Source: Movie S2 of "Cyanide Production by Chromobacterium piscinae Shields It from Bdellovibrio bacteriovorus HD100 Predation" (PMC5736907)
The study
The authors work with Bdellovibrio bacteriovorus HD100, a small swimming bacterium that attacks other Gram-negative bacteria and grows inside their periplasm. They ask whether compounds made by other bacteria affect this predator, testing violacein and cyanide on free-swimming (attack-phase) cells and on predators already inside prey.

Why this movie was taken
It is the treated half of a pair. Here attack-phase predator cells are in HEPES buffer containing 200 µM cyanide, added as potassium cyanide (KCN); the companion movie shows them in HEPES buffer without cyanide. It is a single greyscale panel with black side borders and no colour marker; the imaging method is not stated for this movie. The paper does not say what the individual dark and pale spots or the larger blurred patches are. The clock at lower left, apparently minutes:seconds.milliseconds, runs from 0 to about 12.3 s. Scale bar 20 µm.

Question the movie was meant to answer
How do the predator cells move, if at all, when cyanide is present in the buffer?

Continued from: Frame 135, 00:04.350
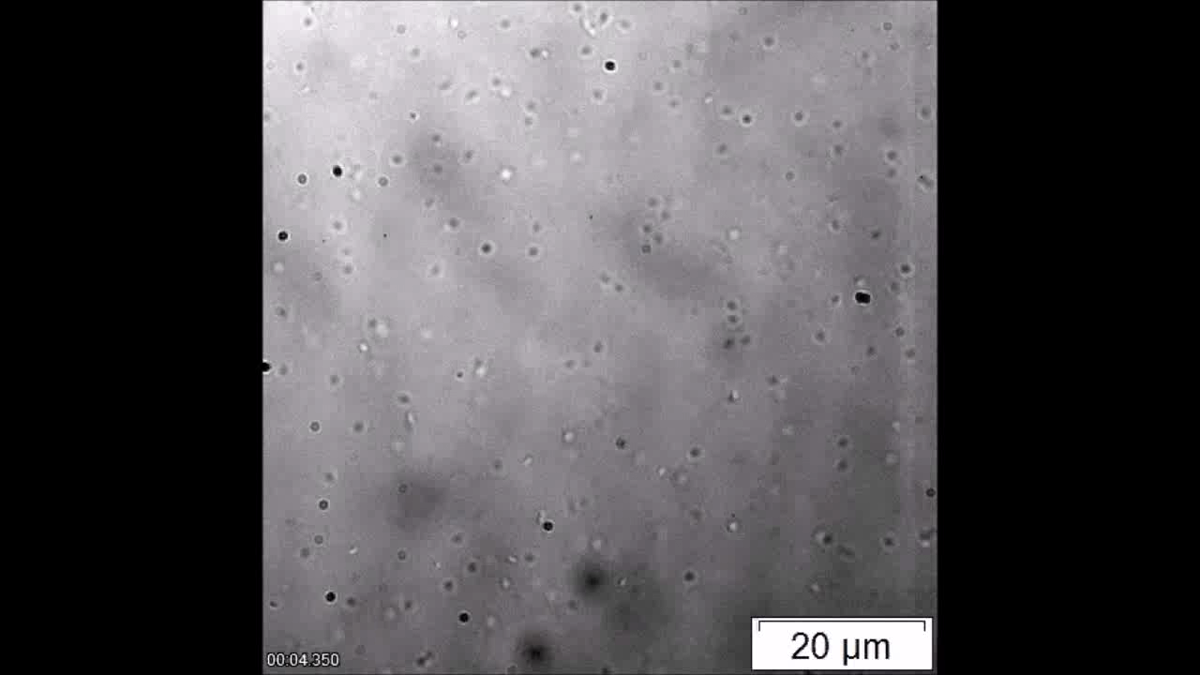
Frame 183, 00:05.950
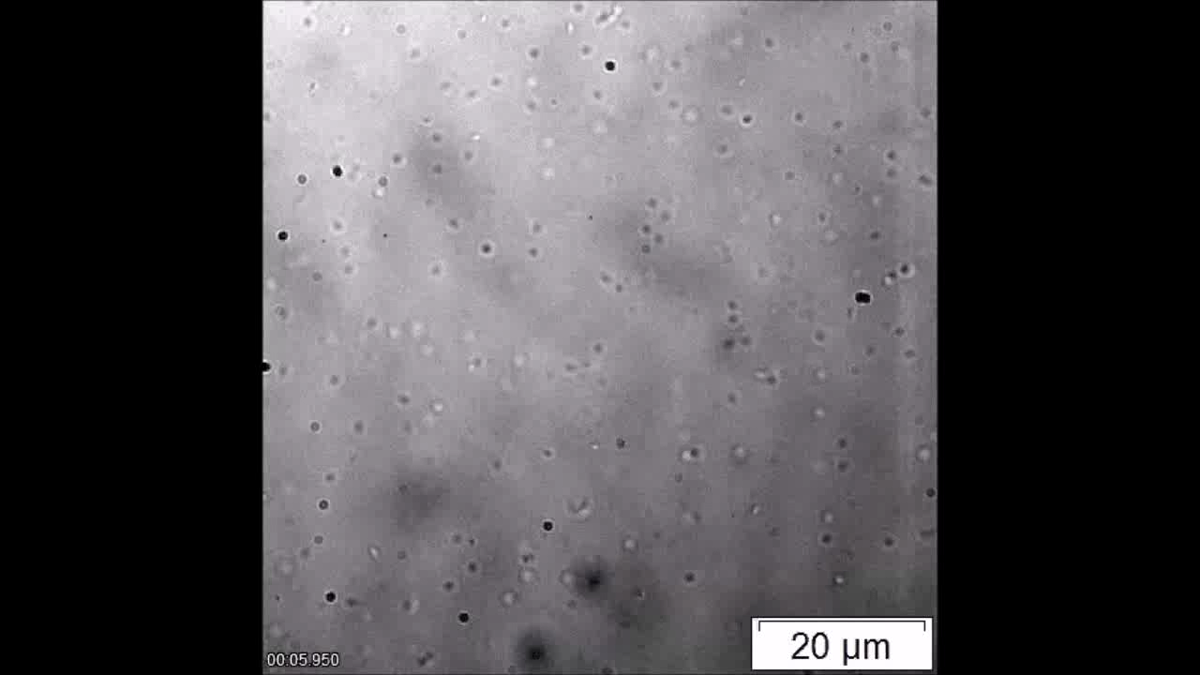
The predators are still carried passively, and the liquid's heading is turning: at the start of this interval cells climb as they go right, by its end most move almost straight rightward, at a little over 2 µm/s. Independent flagella would not re-steer together.

One pair shows how flow varies. Below and right of centre, two neighbouring pale cells both follow the drift. The trailing cell covers about 3.5 µm in 1.6 s, but the leading one covers 7-8 µm, so their gap grows from about 2.5 to over 6 µm. That is more than Brownian motion would usually add. The leader also blurs into a broader ring, so it probably lies at another depth, in faster flow. Weak thrust is possible, but 5 µm/s along the shared drift is well below ordinary swimming.

A cell in the upper left gives the opposite case. Lately a pale passenger, it is now small and dark, and it jiggles within 1-2 µm while its neighbours are carried about 4 µm. It has probably sunk to the slow liquid beside a surface, which suggests that the dark look marks surface depth.

Two other cells at right move 3-4 µm while alternating between compact and rod-like outlines, as freely tumbling bodies would. No traceable cell makes a clear run here, consistent with cyanide having starved most flagellar motors.

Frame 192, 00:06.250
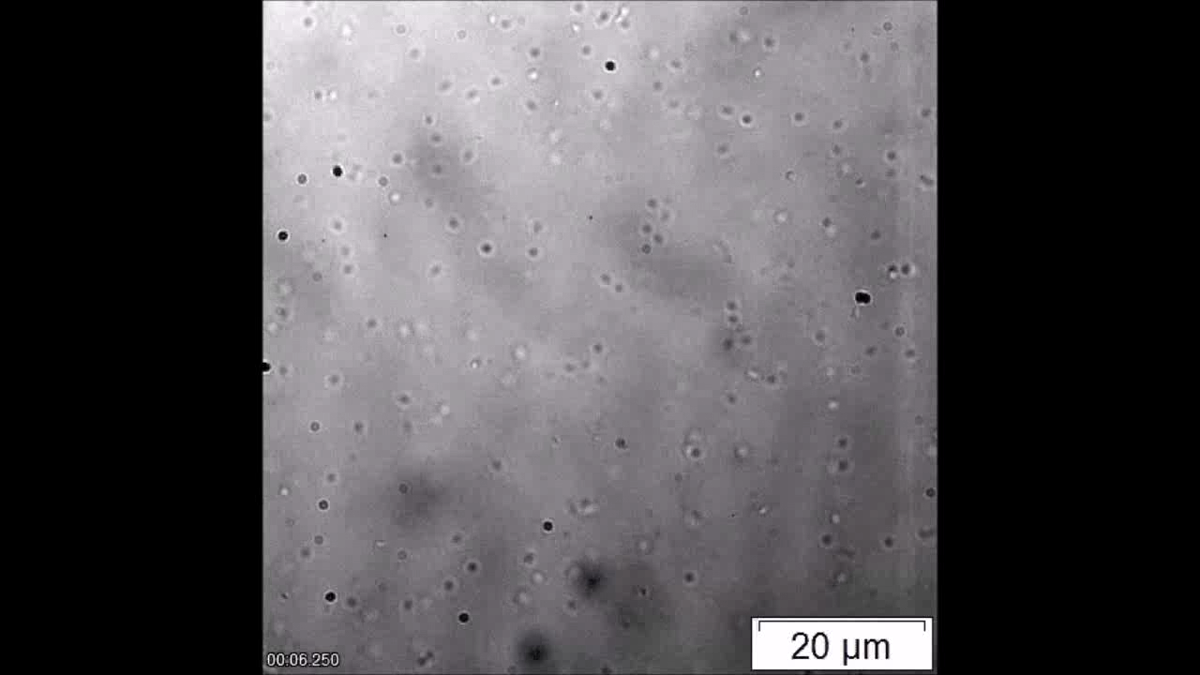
The predators are still moved by the liquid rather than by flagella, and the drift keeps its pace. Over 0.3 s the shared motion is a little over 2 µm/s, almost straight rightward, in the lower part of the field as elsewhere. Several pale candidate cells shift about 1.5-2 µm while others move under 1 µm, a spread that Brownian scatter on the drift supplies; untreated runners would have covered 3-9 µm.

Passing encounters look temporary. At upper left, a pale cell beside a stationary dark spot moves nearly 2 µm clear of it. Below and right of centre, the pale cell that had reached a fixed spot appears to shift from beside it to above it. Both fit cells drifting past at another depth, without lasting attachment.

One small cell below centre fades while moving up and right, probably by leaving focus. A V-shaped pair flattens with little displacement, as passive rotation could produce. Cyanide-starved motors remain the likely, but unmeasured, cause.

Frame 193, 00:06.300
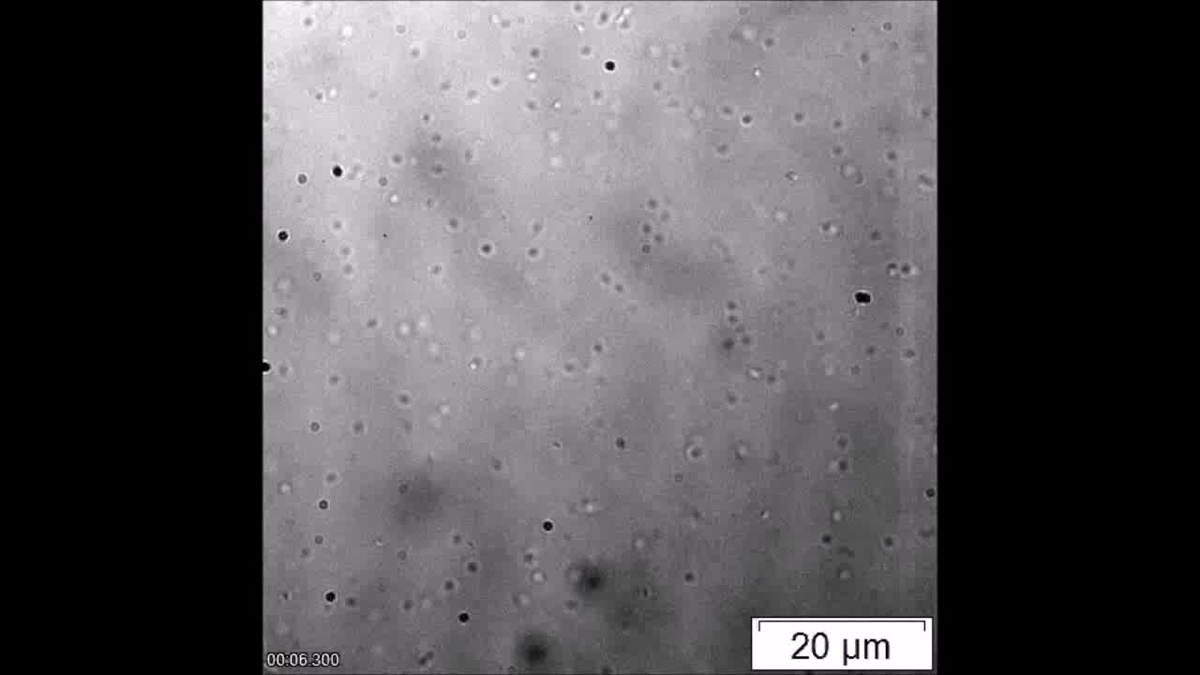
The predators are again mostly jostled in place rather than visibly propelled. In 0.05 s the pale candidate cells I can follow shift only about 0.2-0.6 µm, where untreated runners would have advanced about 0.5-1.5 µm. Their headings differ: at lower right, one moves up and right while a smaller neighbour moves mainly downward. This mixture fits Brownian motion over so short a step, with the shared drift adding only about 0.1 µm.

Right of centre, a compact pale cell becomes a slanted, rod-like spot with very little displacement. Thermal torque can turn a body about a micrometre long by tens of degrees in this time, so no motor is required, but the image is redrawn by compression at this step and outlines change even in fixed spots. The same caution applies to the pale cell above the fixed spot below and right of centre, which grows fainter while that spot stays put and may be changing depth.

Motors starved of energy by cyanide still fit, but slow residual propulsion would be hidden in steps this small.

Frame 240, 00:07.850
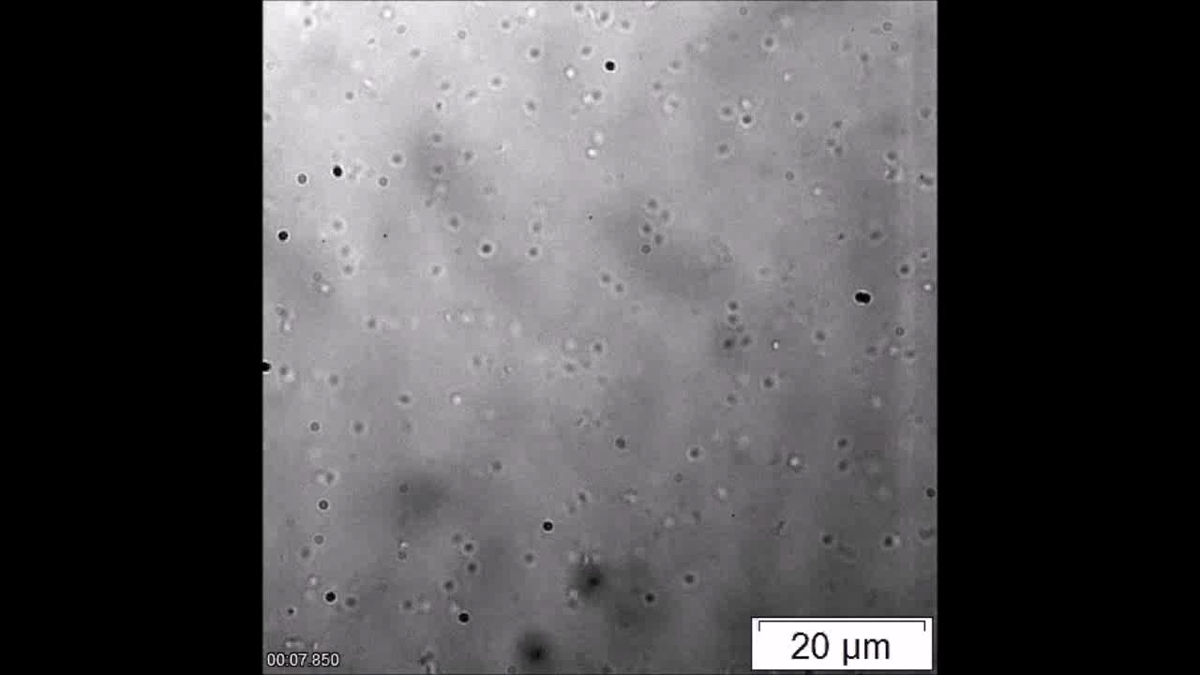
Most predators still drift as passengers. Over 1.55 s, long enough for an untreated runner to cover tens of micrometres, two pale cells in the upper middle stay neighbours while moving about 5 µm rightward. This 3 µm/s matches the established drift, and travelling together suits shared flow better than two independent motors.

Below and left of centre, one dark cell breaks from the flow. From about 7.2 s it runs about 7 µm down and to the left in 0.65 s, roughly 11 µm/s, straight and against the drift, while fixed spots and pale passengers beside it keep to theirs. Brownian motion could not supply this, so a flagellar motor probably still has power. The untreated companion shows cells running at this pace and faster, but there they are common.

Left of centre, a cell moves about 4 µm rightward while passing through rod-like, dark and compact appearances, as it probably tumbles and changes depth; it uncovers a fixed dark spot, so that overlap was not lasting attachment. The small dark cell in the upper left still hovers, moving only 2-3 µm net.

The scarcity of runs still suits motors de-energised by cyanide in most cells, which the frames cannot measure, but this cell shows that not all are stopped.

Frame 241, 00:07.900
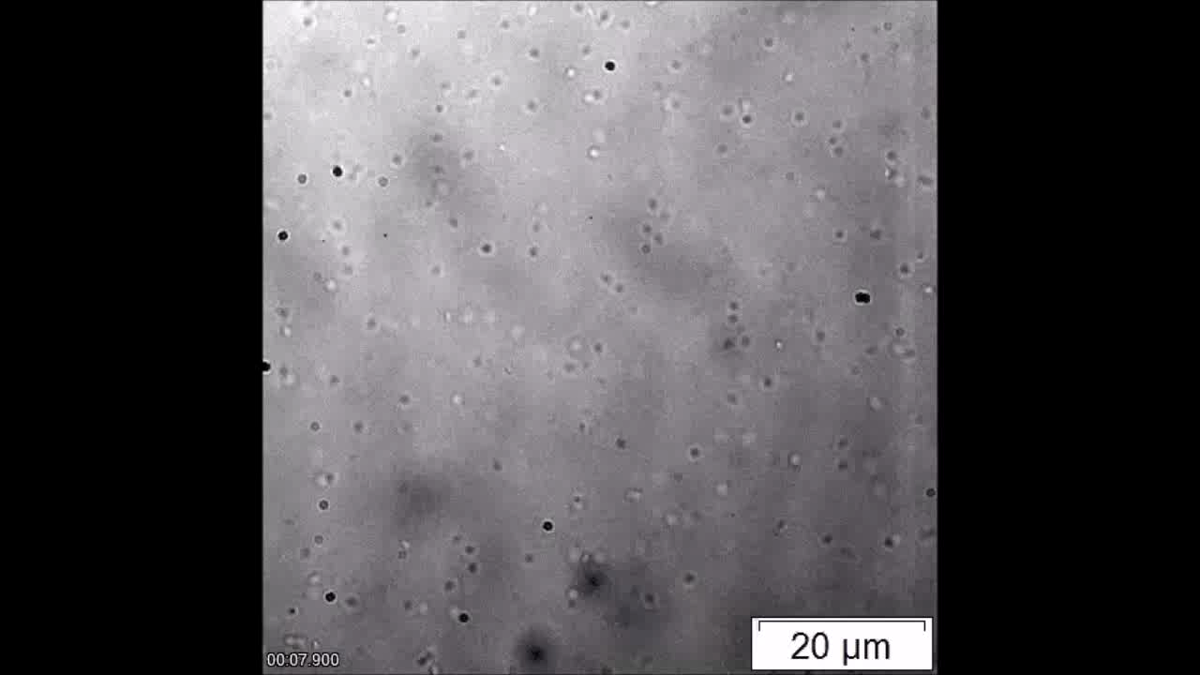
Most predators are still jostled and carried rather than visibly swimming. In 0.05 s most pale candidate cells I can follow move about 0.2-0.8 µm, and many, from the left side to the lower right, share a rightward component while the fixed dark spots stay put. That shared part is only about 0.13 µm, just what the usual drift of about 2.5-3 µm/s supplies, and the rest is Brownian scatter of a few tenths of a micrometre. A shared heading argues against independently steered flagella.

The dark cell below and left of centre that has been running down and to the left is now passing over a fixed dark pair. It moves less than a micrometre here, too little to judge by itself.

Scatter is evident elsewhere: one pale cell at lower right moves mainly upward, and a neighbour hardly shifts. Also at lower right, a ringed pale cell becomes a part-pale, part-dark body almost in place, perhaps by tilting or changing depth, though a compression refresh redraws outlines at this step.

Cyanide-starved motors remain plausible for most cells, but so brief a step cannot exclude weak thrust.

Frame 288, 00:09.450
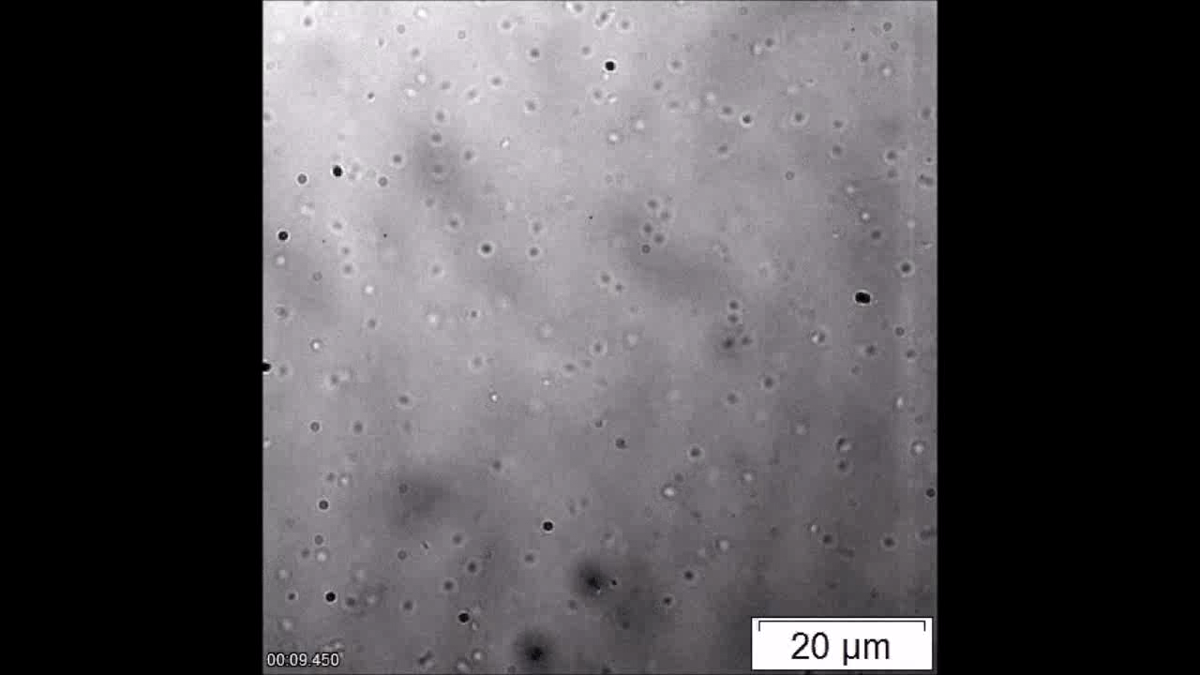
Most predators still drift as passengers. Over 1.55 s, when untreated runners would have covered tens of micrometres, two pale cells, one in the left middle and one below it, each move about 4.5 µm, almost straight rightward. That matches the established flow of about 3 µm/s.

The running dark cell below and left of centre passes the fixed dark pair and carries on leftward for another 5-6 µm in about 0.6 s. It then turns pale and fades by about 9.2 s, probably by leaving the surface for deeper liquid. Its whole run covers about 13 µm in a little over a second, against the flow, so its motor must have kept some power in cyanide.

In the upper left, the small dark cell that had hovered for several seconds stops jiggling at about 8.3 s and then holds its place among the fixed spots, which it now resembles. It has probably stuck to the surface, so at least one fixed dark spot is a predator rather than debris.

The largest passive mover, also in the upper left, resolves into two pale spots whose axis swings upright and then tilts. Attack-phase cells do not divide, so these are probably two cells that had overlapped in projection.

Most cells make no run, consistent with cyanide depriving their motors of proton motive force, though the frames do not measure it.

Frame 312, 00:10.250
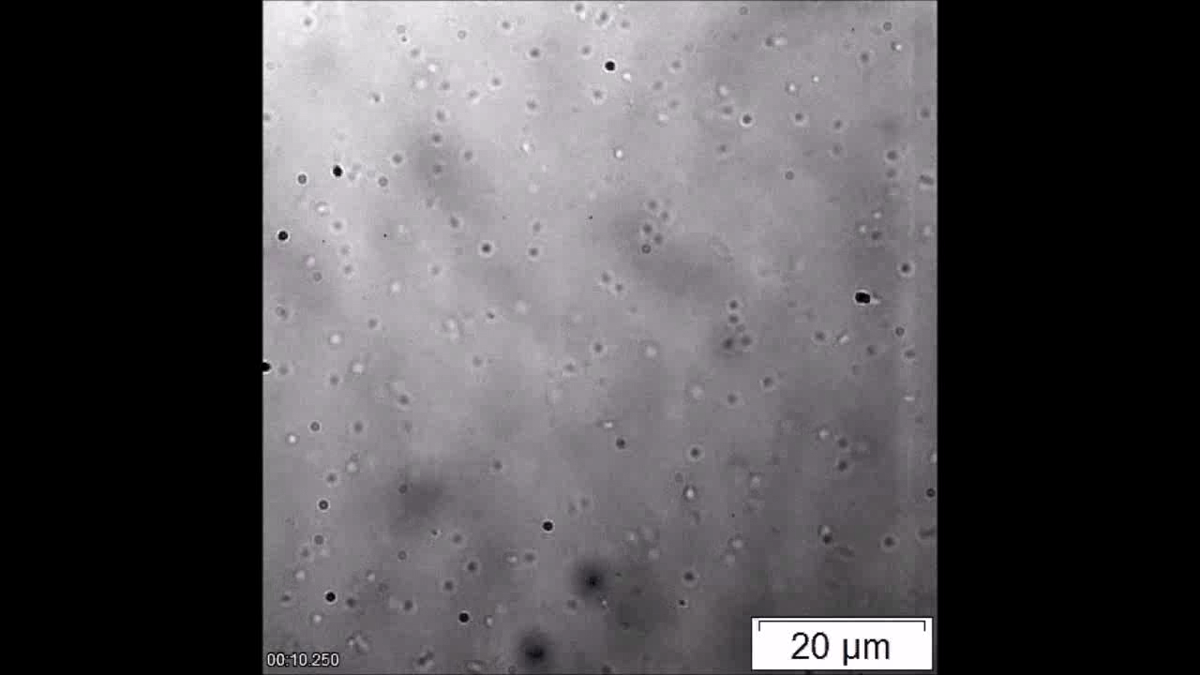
The predators keep drifting rather than swimming. Over 0.8 s, pale candidate cells in the upper left, left middle and lower right move about 2-3.5 µm, with a shared pace near 2.7 µm/s, where an untreated runner would probably have covered ten micrometres or more. Headings are nearly straight rightward, with small scatter up or down, as they have been since the liquid's flow turned some seconds ago. Many cells sharing that heading suits flow, since independent flagella would not steer together.

Right of centre, a pale cell overlapping a stationary dark spot moves nearly 3 µm clear of it, while that spot stays put, so the overlap was not lasting attachment. The cell that came to rest in the upper left still holds its place, so settling can last when a cell reaches the surface itself. At lower right, a slanted cell travels about 2.5 µm and ends more upright, probably through passive rotation. Also in the upper left, another small dark body shifts only about 0.6 µm; it may lie in slower liquid near a surface.

Flagellar motors de-energised by cyanide remain a good but unmeasured explanation for most cells.

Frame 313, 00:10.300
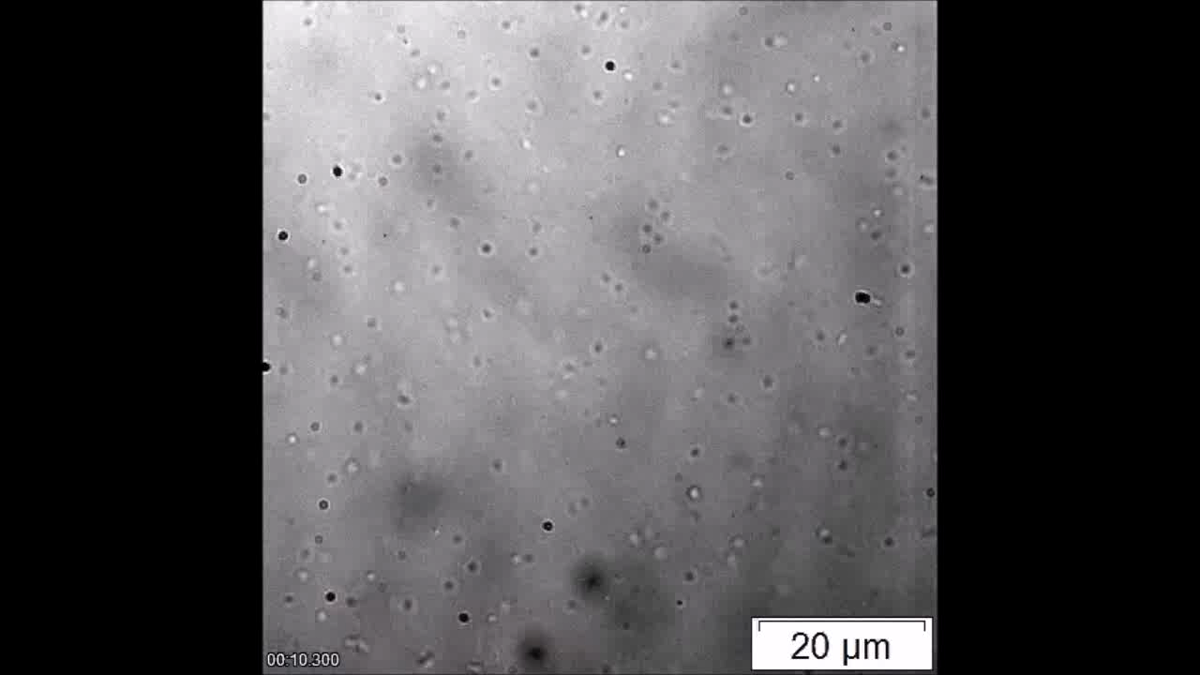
The predators are still carried and jostled, with no cell making a distinct swimming run. In this 0.05 s step many pale candidate cells, from the left middle to the lower right, shift about 0.3-0.7 µm, with a small common rightward part, while the fixed dark spots stay put. The common part, about 0.13 µm, is what the steady drift supplies, so there is no sign of a pulse in the flow.

Brownian scatter lies on top. Just below centre, a pale, two-lobed cell moves about 0.9 µm up and right and becomes compact, the largest clear step I can follow. A short rod tipping toward the optical axis would do this, and the compression refresh at this step can also reshape a spot. Since untreated runners advance about 0.5-1.5 µm in this time, slight thrust cannot be excluded. A pale spot at lower left hardly moves, so pale contrast does not by itself mark a free cell.

Motors de-energised by cyanide still fit, but this step adds little proof.

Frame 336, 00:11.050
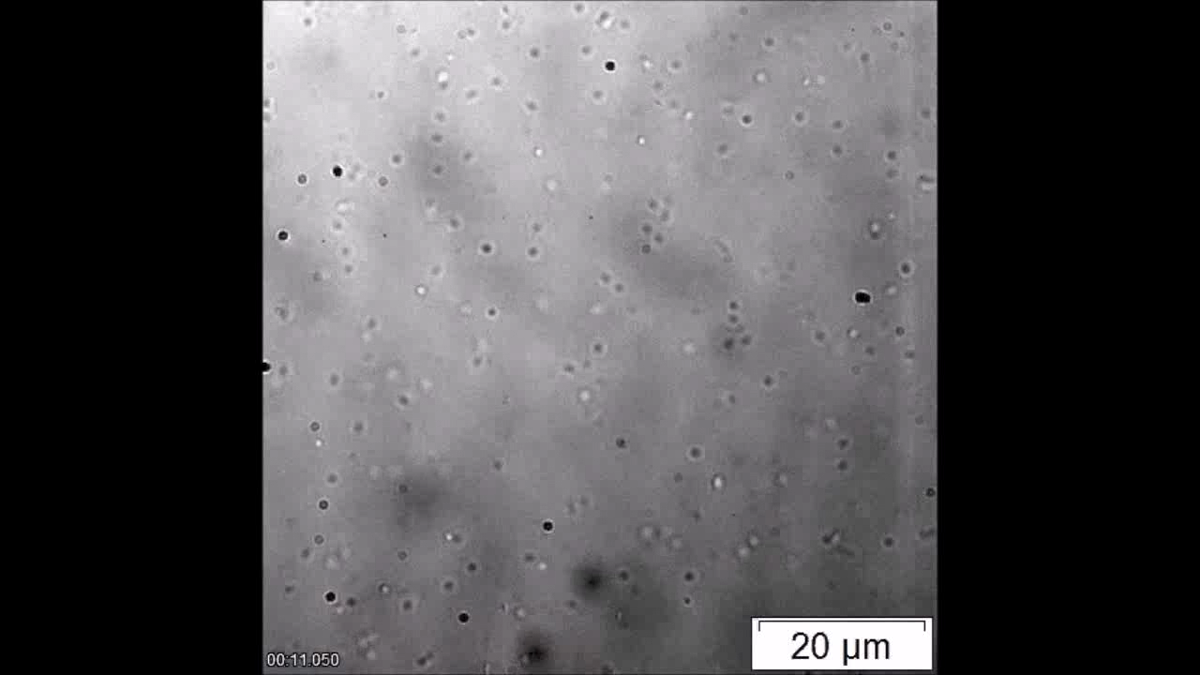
The predators still drift as passengers. Over 0.75 s, when an untreated runner would have covered about 7-20 µm, pale cells in the upper middle, left middle and below centre move only about 2.5-3.5 µm, mainly rightward. The shared pace, close to 3 µm/s, continues the earlier flow. Some end up slightly higher and others slightly lower, as Brownian scatter would produce.

At lower left, a pale cell beside a fixed dark spot lingers, slips beneath it, then ends about 3 µm farther right, with its fastest step last. Left of centre, another clears a stationary dark spot by a similar distance. Neither becomes attached, so these were probably passes at different depths.

A small dark body left of centre swings between rod-like and round outlines while wandering a few tenths of a micrometre left and then ending well under 1 µm to the right. It barely follows the flow, so it probably tumbles in the slow liquid beside a surface, driven by thermal motion alone. The absence of clear runs in this interval still fits flagellar motors de-energised by cyanide, a cause these frames do not measure.

